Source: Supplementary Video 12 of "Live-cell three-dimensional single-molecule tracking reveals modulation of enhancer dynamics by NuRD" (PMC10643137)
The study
The authors track single NuRD molecules and labelled enhancer sites in living mouse embryonic stem cells, with and without MBD3, the subunit that links the two halves of NuRD, to ask whether NuRD affects chromatin movement.

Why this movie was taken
It shows labelled genomic sites with their computed tracks drawn on the image. MBD3-inducible cells express low levels of dCas9-GFP, a dead Cas9 that sits on DNA without cutting it, plus 36 guide RNAs aimed at a Tbx3 enhancer. Grey is GFP: labelled sites are bright foci, and unbound dCas9-GFP gives background. Coloured lines are tracks; the colour code is not explained. Filmed in one 2D plane, 500 ms exposures; the printed clock runs from 25.0 to 124.5 s over 200 frames. Scale bar 2 µm. Single panel. Whether MBD3 was present in this cell is not stated.

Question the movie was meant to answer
How do the labelled sites move over time in a living cell?

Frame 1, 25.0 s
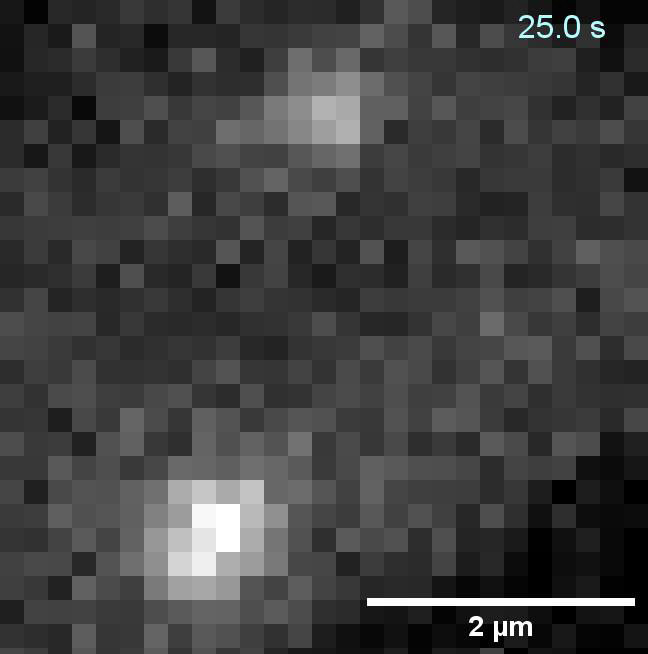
The chromatin fibre carrying a Tbx3 enhancer is the moving object here. Tbx3 encodes a transcription factor that helps sustain the self-renewing state of mouse embryonic stem cells, and its enhancer must come near its promoter, or share factors with it, to act. Chromatin in living nuclei is never still: thermal and ATP-driven forces jostle each locus, while the attached polymer and crowded surroundings pull it back, so loci typically move subdiffusively. NuRD, which joins CHD4 remodelling to HDAC1/2 deacetylation through MBD3, could alter that freedom, and the tracks will record how far each site wanders.

At this moment two sites stand out, about 3.2 µm apart, where many dCas9-GFP molecules have probably gathered on the tiled guide targets. The companion whole-nucleus film of this cell (Supplementary Video 10) shows both inside one nucleus, so they could be the two Tbx3 alleles, though an off-target cluster or aggregate cannot be excluded. The fainter site may lie partly out of focus or hold fewer dCas9 molecules. The brighter one is broad and slightly elongated, which could reflect movement during the 500 ms exposure, defocus or unresolved sister chromatids. Unbound dCas9-GFP fills the surrounding nucleoplasm weakly. The darker corner beside the brighter site is part of a large compartment inside the nucleus that holds less dCas9-GFP, probably a nucleolus. No track is drawn yet, so mobility remains unknown.

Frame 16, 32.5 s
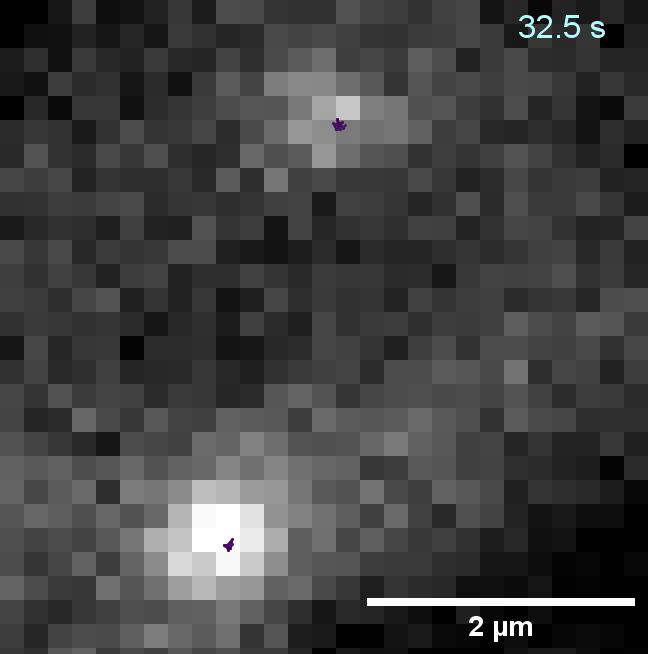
Both labelled sites jiggle in place rather than travel, as expected for loci held back by their own chromatin fibre and crowded surroundings. After 7.5 s each track is a compact knot only about 0.1 µm across, smaller than one image pixel. The fainter site's path folds back on itself into a star-like tangle. The brighter site first shifts mainly sideways, makes a small excursion toward the other site and away from the dark intranuclear compartment at about 29–30 s, then turns back.

Such reversals fit a polymer pulling a displaced segment back, but localisation error could produce much of a knot this small, especially at the dim site. The sites stay about 3.2 µm apart, with no sign of shared drift or nuclear rotation. Both foci persist while the background flickers, consistent with dCas9-GFP stably occupying the guide targets. The brighter focus changes outline between exposures, so its earlier elongation is weak evidence for separated sister chromatids.

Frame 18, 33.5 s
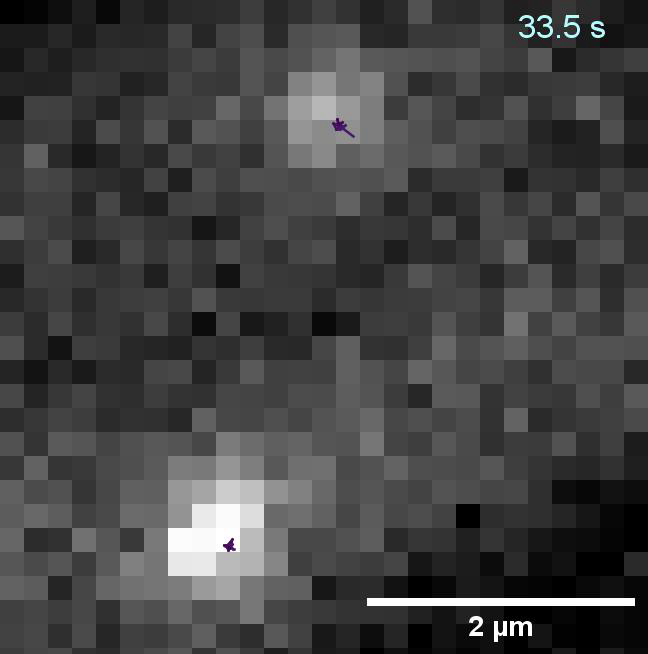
The fainter Tbx3 site makes its longest step so far and appears already to have come back. A spur reaching a little over 0.1 µm from the knot is drawn at 33.5 s, just after the track had added almost nothing. The overlay appears to run about one exposure late, so the spur probably records 33.0 s: in that exposure the dCas9-GFP focus is centred about 0.1 µm from its place in the exposures before and after. The brighter site adds only a short leg to its own knot. Drift of the stage or the whole nucleus should have displaced both tracks alike, so it does not explain the step.

If real, this could be a brief slackening of local constraint or a kick transmitted along the chromatin fibre, undone by the tether within about half a second. Thermal fluctuation alone could also produce an occasional large step. The site is dim and its position is uncertain by roughly 0.03 µm along each axis, so the step stands only modestly above error, and the track is derived from the same photons as the focus, which makes their agreement no independent test. One step cannot show that the enhancer has entered a faster state, and it says nothing specific about NuRD.

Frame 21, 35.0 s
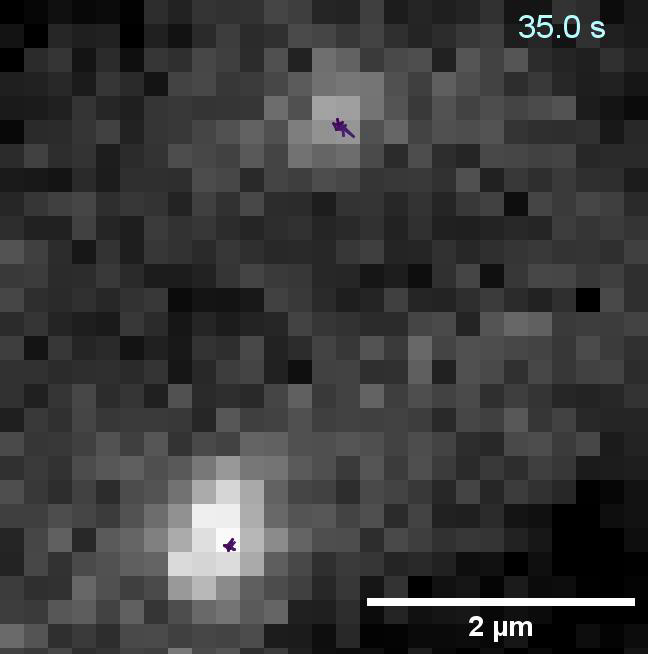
The fainter Tbx3 site does not carry on in the direction of its large step. Its spur grows no longer after 33.5 s, and the following short legs lie back beside the old knot, so the locus has returned within about a second. That prompt return is what an elastic chromatin tether would produce, but it is equally what one poorly localised exposure would produce. Either way, it weakens the idea that the enhancer had entered a more mobile state.

The brighter site barely adds to its knot, although its dCas9-GFP focus looks compact, bent or elongated in successive exposures. Those outlines do not persist, so they probably reflect photon noise and small motions within each exposure rather than sister chromatids separating.

Both tracks sit about 0.1 µm to the same side of their foci, a fixed overlay offset rather than movement of either locus.

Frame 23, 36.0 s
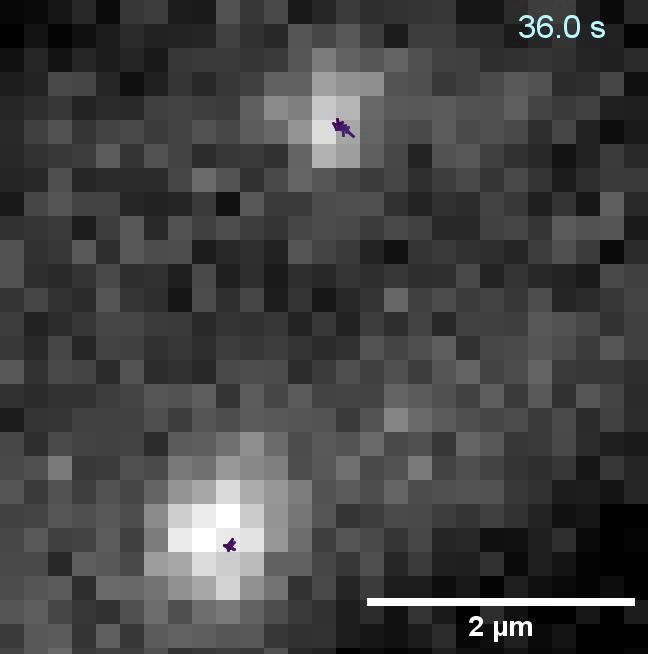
Both Tbx3 sites remain confined to ground they have already covered. Over this second the fainter site adds only short legs that fill in the gap between its old knot and the base of the spur, without extending the spur's tip. The brighter site retraces its own knot with no visible growth. Continued revisiting fits loci held by their chromatin fibre, although repeated localisation of a nearly still site with some error would look much the same.

The fainter site's dCas9-GFP focus becomes stronger, first mainly in one pixel at 35.5 s and then across several neighbouring pixels at 36.0 s, while the background changes little. The locus may have moved slightly toward the focal plane, a motion that a 2D track cannot record. Photon noise could contribute, and extra dCas9 binding is possible but cannot be distinguished here. If the gain persists, a change in depth or occupancy becomes more likely than noise.

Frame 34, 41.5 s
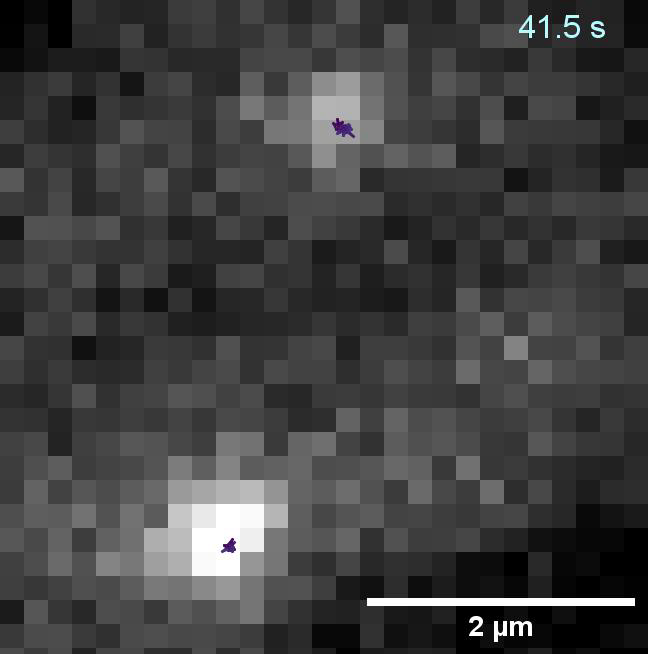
Both Tbx3 sites stay caged: over these 5.5 s, neither one moves to new ground. The fainter site keeps filling in its old knot and the base of the spur, and the spur's tip from 33.5 s is never passed. The brighter site mostly retraces its path until about 40.5 s, then adds a short leg of roughly 0.05 µm outside its knot by 41.5 s, too small to separate from localisation error.

A freely diffusing locus would tend to spread over a widening area, so this plateau favours tethered chromatin. A nearly motionless site measured with error would also plateau, so the knots are best read as an upper limit on real movement over these seconds.

The fainter focus lost its extra dCas9-GFP signal in the exposure after 36.0 s, but similar brief gains recur at about 39.5 and 40.5 s before it dims again by 41.5 s. Such flicker argues against a lasting change in depth or dCas9 occupancy at 36.0 s, leaving photon noise or brief excursions in depth.

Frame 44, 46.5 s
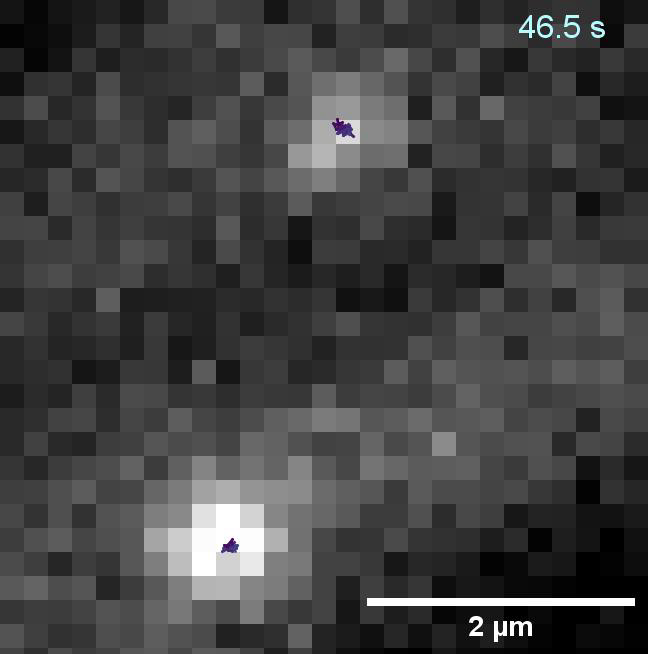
Both Tbx3 sites remain caged for another 5 s, and the brighter one explores slightly more of its cage. Its short leg at 41.5 s leads nowhere: from about 43–44 s the site instead adds points on the opposite side of its knot, widening the base by only about 0.02–0.03 µm. The fainter site thickens its existing knot without passing the old spur tip.

Such slow filling could come from a locus sampling the space its chromatin tether allows, but repeated localisation error also widens a knot gradually as points accumulate. Neither track shows a lasting directional shift, and the sites are still about 3.2 µm apart, so there is no sign of approach between the loci or of active transport.

Both dCas9-GFP foci persist through more than 20 s of imaging, although their outlines keep changing. That supports sustained labelling of the same sites, but does not show whether individual dCas9 molecules stay bound or exchange.

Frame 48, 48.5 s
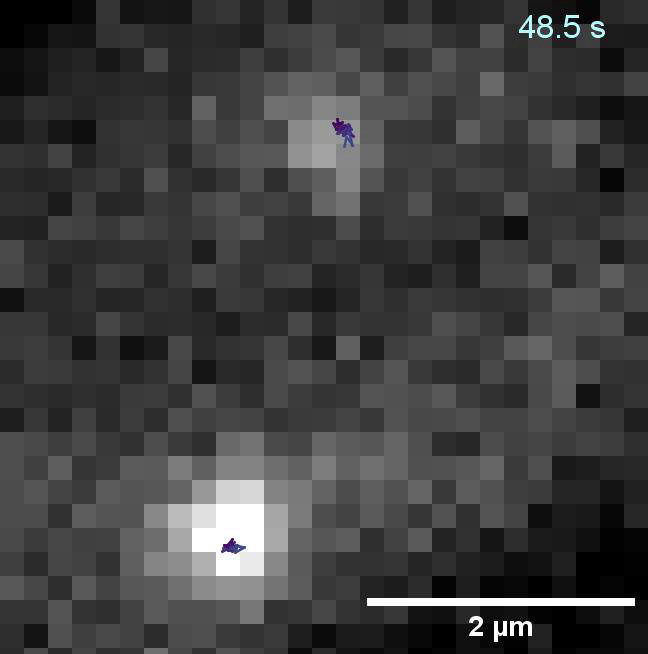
The fainter Tbx3 site now samples ground beyond its earlier cage, so the plateau I described was only a lower bound on the space it visits over longer times. By 47.0 s it has stepped about 0.07 µm past the old spur tip, roughly toward the brighter site. It then returns toward the knot, and by 48.5 s it has stepped out a second time, leaving a two-pronged fork. The brighter site shifts sideways by about 0.06 µm from 47 s and is still displaced at 48.5 s, although its drawn legs go out and back.

Out-and-back steps fit a locus fluctuating on an elastic chromatin tether. A second outward step makes a single bad localisation less likely, and the dCas9-GFP focus, averaged over 47–48.5 s, is centred about 0.08 µm from its previous place. The differing directions argue against stage drift alone. In the companion whole-nucleus film, however, the end of the nucleus beyond the fainter site is drawing in by about 0.1 µm around now, in the same direction as that site's move, so nuclear deformation may supply part of it. The foci are now about 3.1 µm apart, far too distant for this to signal contact.

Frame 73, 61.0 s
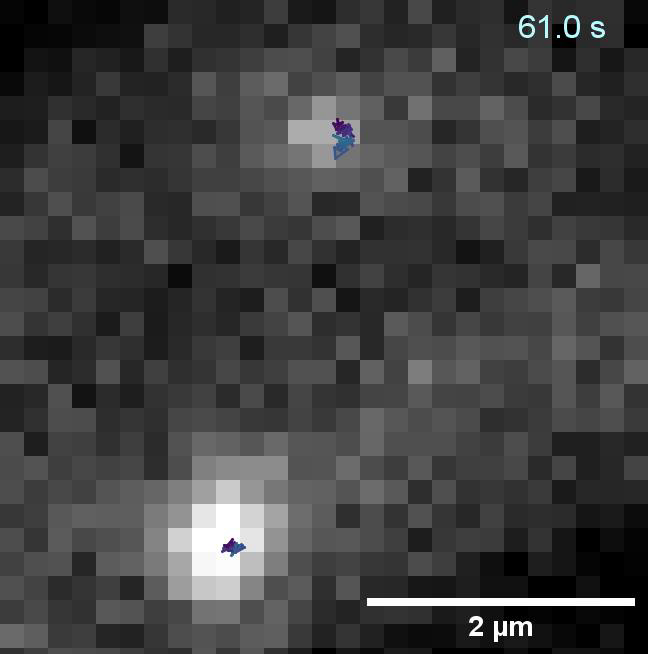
The fainter Tbx3 site has shifted its whole cage, not just stepped out and back. Between 48.5 and 52.5 s it pushes about 0.09 µm beyond its previous reach, tracing an open loop. For the next 8.5 s its steps mostly fill in around that loop, leaving the oldest knot largely unvisited, so the centre of its wandering has moved roughly 0.1 µm toward the brighter site. The brighter site mainly fills in the side of its knot sampled since 47.5 s.

Random localisation error should scatter around a fixed centre, so this sustained bias makes real movement more likely. The dim dCas9-GFP focus flickers, but averaged over several seconds it is displaced the same way, by about 0.13 µm at 49–52.5 s and 0.08 µm afterwards. Simple stage drift would have carried the brighter site too. The companion whole-nucleus film shows the end of the nucleus beyond the fainter site drawn in by about 0.1 µm over this period, enough to carry much of the settled shift, while the early push goes somewhat further than the surrounding nucleus. The cage therefore probably moves largely with the deforming nucleus, with faster local jiggling on top. The sites remain about 3.1 µm apart, and nothing here isolates NuRD's role.

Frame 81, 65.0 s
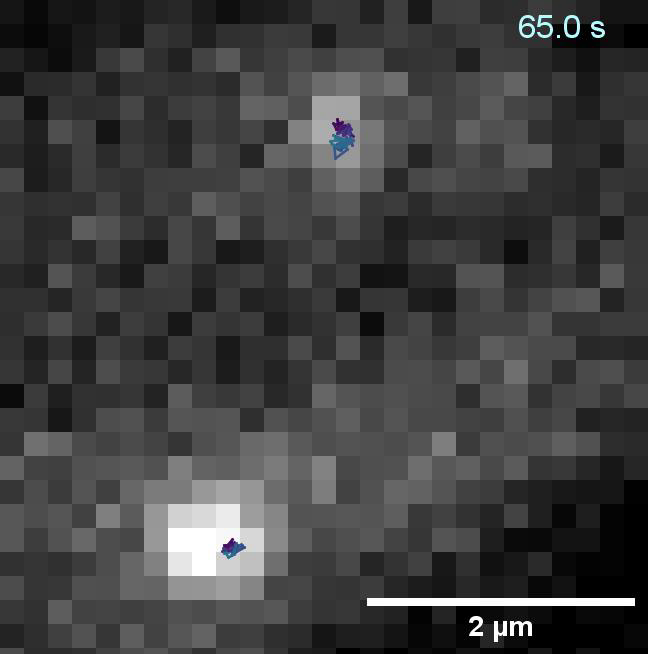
The fainter Tbx3 site keeps its displaced position, while the brighter one moves back across its knot. Over these 4 s the fainter site's new legs fill in the area around the loop and widen it sideways by only about 0.03 µm. They neither pass the loop's tip nor go back to the oldest knot. The offset has lasted more than 12 s, which makes a chance run of localisation errors unlikely and fits a site carried by slowly moving surroundings, the deforming nucleus included.

The brighter site adds a short leg at the edge of its knot by about 63 s, roughly 0.03 µm beyond its old outline. Its dCas9-GFP focus, averaged over 61.5–65 s, is centred about 0.06 µm from where it sat over the preceding 8 s, so the locus has given up its sideways displacement of 47.5 s. A return of this kind fits confined motion. Its changes of outline between single exposures are no evidence of displacement by themselves. The sites stay about 3.1–3.2 µm apart, so the two loci show no further approach.

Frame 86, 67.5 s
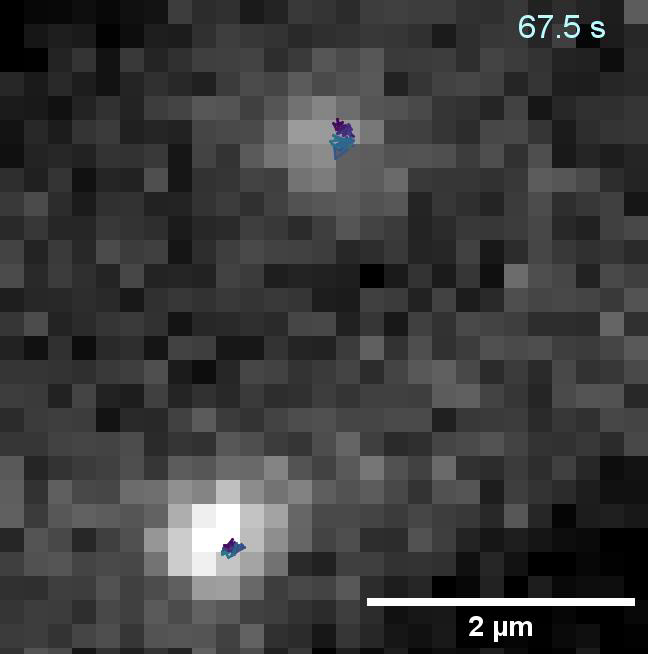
Both Tbx3 sites stay on the ground they already hold. The fainter site's new legs lie at the base of the loop traced around 50 s and begin to fill its inner part, but the loop's tip is not revisited; the filled look at 67.5 s comes from a blurred overlay in that frame. Averaged over 65.5–67 s, its dCas9-GFP focus stays displaced toward the brighter site by about 0.15 µm from its starting place, so the shifted cage persists.

At 67.5 s the focus is less sharply peaked and its centre lies about 0.07 µm nearer the brighter site than in the preceding exposures. The locus may have moved during that half second, but the change is only about twice the error expected for one dim exposure. The brighter site adds almost nothing to its knot, so there is no shared drift to explain it. The fainter site's next positions will show whether this is a real foray.

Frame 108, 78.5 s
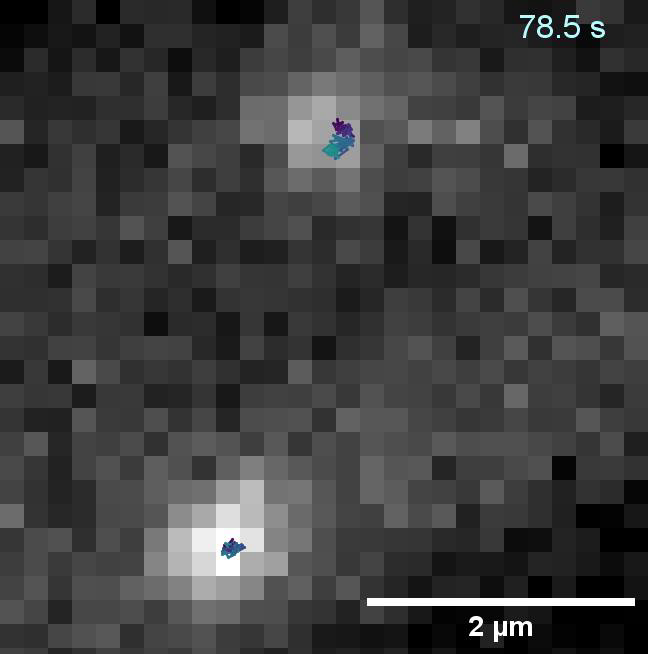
The fainter Tbx3 site's cage has drifted again, this time sideways. By 70–71 s it opens a small loop beside the ground it held around 50–67 s. Over the next several seconds new legs fill that loop and widen the track by about 0.06 µm, without passing the older tip. Its recent positions centre almost 0.2 µm from its starting knot.

The brighter site behaves differently: its knot keeps its outline, and by 73 s new legs cover much of its oldest part. One locus returning to its starting ground while the other wanders argues against stage drift and fits differences in local chromatin constraint. The dCas9-GFP focus supports the fainter site's move: averaged over several seconds, its centre shifts about 0.08 µm sideways from 68 s on. The companion whole-nucleus film shows little sideways movement of the surrounding nucleus at that time, so this step is probably local.

Motion of a longer chromatin segment, with faster jiggling around it, would produce such a relocation, although movement in depth at this dim site cannot be excluded. The sites remain about 3.1 µm apart.

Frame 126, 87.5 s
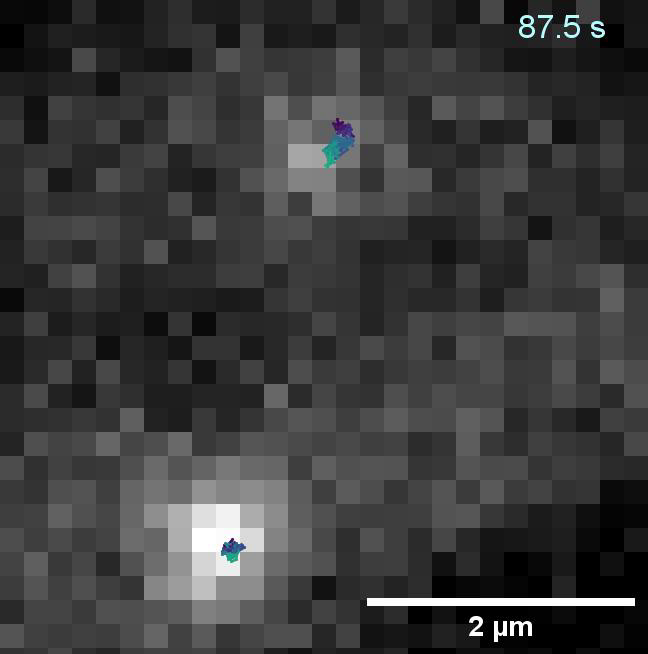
The brighter Tbx3 site now shifts within and slightly beyond its long-held cage, while the fainter one drifts further. From about 83 s the brighter site's new legs gather along the edge of its knot facing away from the other locus. They extend it by only about 0.03 µm, but recent positions lie some 0.07–0.09 µm from its oldest ground. The fainter site pushes out a spur by 82.5 s, fills in around it and reaches slightly beyond by 87.5 s, about 0.07 µm past its previous limit. Their averaged dCas9-GFP foci confirm both shifts, about 0.04 µm for the brighter and 0.09 µm for the fainter since 78.5 s.

Both loci move in nearly the same direction, and the companion whole-nucleus film shows the end of the nucleus beyond the fainter site drawing in further, to about 0.2 µm since 25 s. Nuclear deformation therefore supplies a shared part. The fainter site moves more than its surroundings, which leaves some local chromatin motion.

Because the fainter locus follows the brighter one and gains on it, the separation has narrowed from about 3.2 to 3.0 µm. That slow change reflects deformation at least partly and gives no sign of the loci being brought together.

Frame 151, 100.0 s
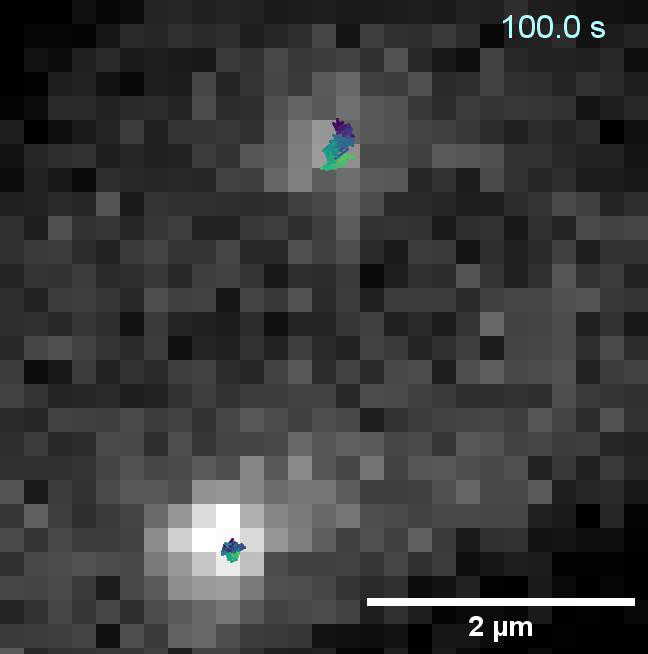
The fainter Tbx3 site breaks from its slow drift and swings sideways, while the brighter site stays caged. Until 94 s the fainter site mostly revisits recent ground. New legs appear along the far end by 95–96 s, and by 98 s they cross to the opposite flank. The outermost points of the two flanks lie about 0.2 µm apart, but the averaged dCas9-GFP focus moves by about 0.09 µm, so the usual displacement is smaller than the extremes suggest. This ground lies beside the earlier track rather than farther along its drift, so the locus probably wanders within a slowly shifting chromatin domain rather than being carried steadily one way.

The brighter site's newest legs fall inside its existing knot. In the companion whole-nucleus film the region around the fainter site also moves, by about 0.03–0.05 µm in the same sideways direction. That leaves most of the swing to local chromatin motion, with localisation error at the dim site adding scatter. The loci were at their closest, just under 3.0 µm, at 88–94 s, and the swing carries the fainter one slightly away from its neighbour, to about 3.0 µm.

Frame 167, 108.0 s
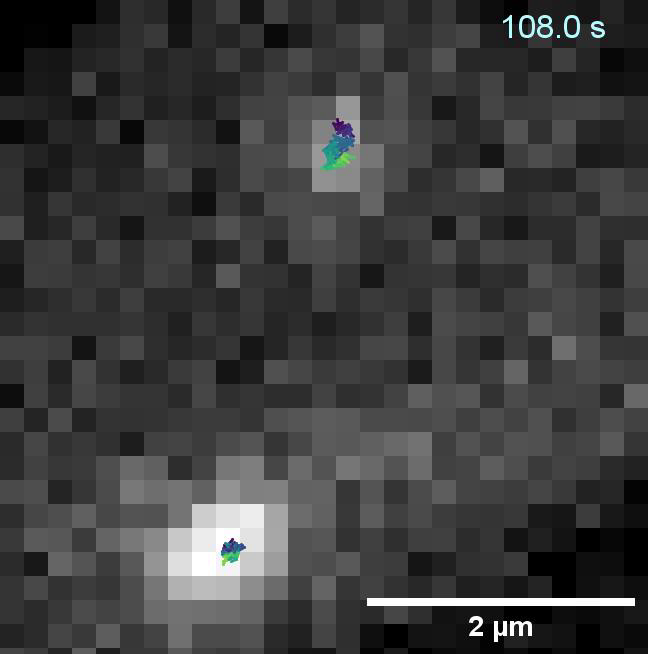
The fainter Tbx3 site settles on the flank it swung to by 98 s. Its newest legs cluster there and fill the area without widening the track, so the locus has held this ground for about 10 s. That persistence makes a brief run of bad localisations less likely and fits a locus pausing in a new part of its chromatin neighbourhood. Its dCas9-GFP peak changes sides between exposures, but the average over these seconds stays on the new side, in line with the track.

The brighter site changes later. Its knot keeps its outline through 104 s, then by 105.5 s it puts out a small spur on the side facing away from the other locus, and recent legs stay near it. The spur gains only about 0.03–0.05 µm, close to plausible error, but it continues the bias seen since 83 s, and the averaged focus has also moved about 0.02 µm that way, so its cage is probably creeping too. The fainter focus moves by a similar small amount in the same direction, as does the nucleus in the companion film, so shared nuclear motion is enough to explain the creep. The loci remain about 3.1 µm apart.

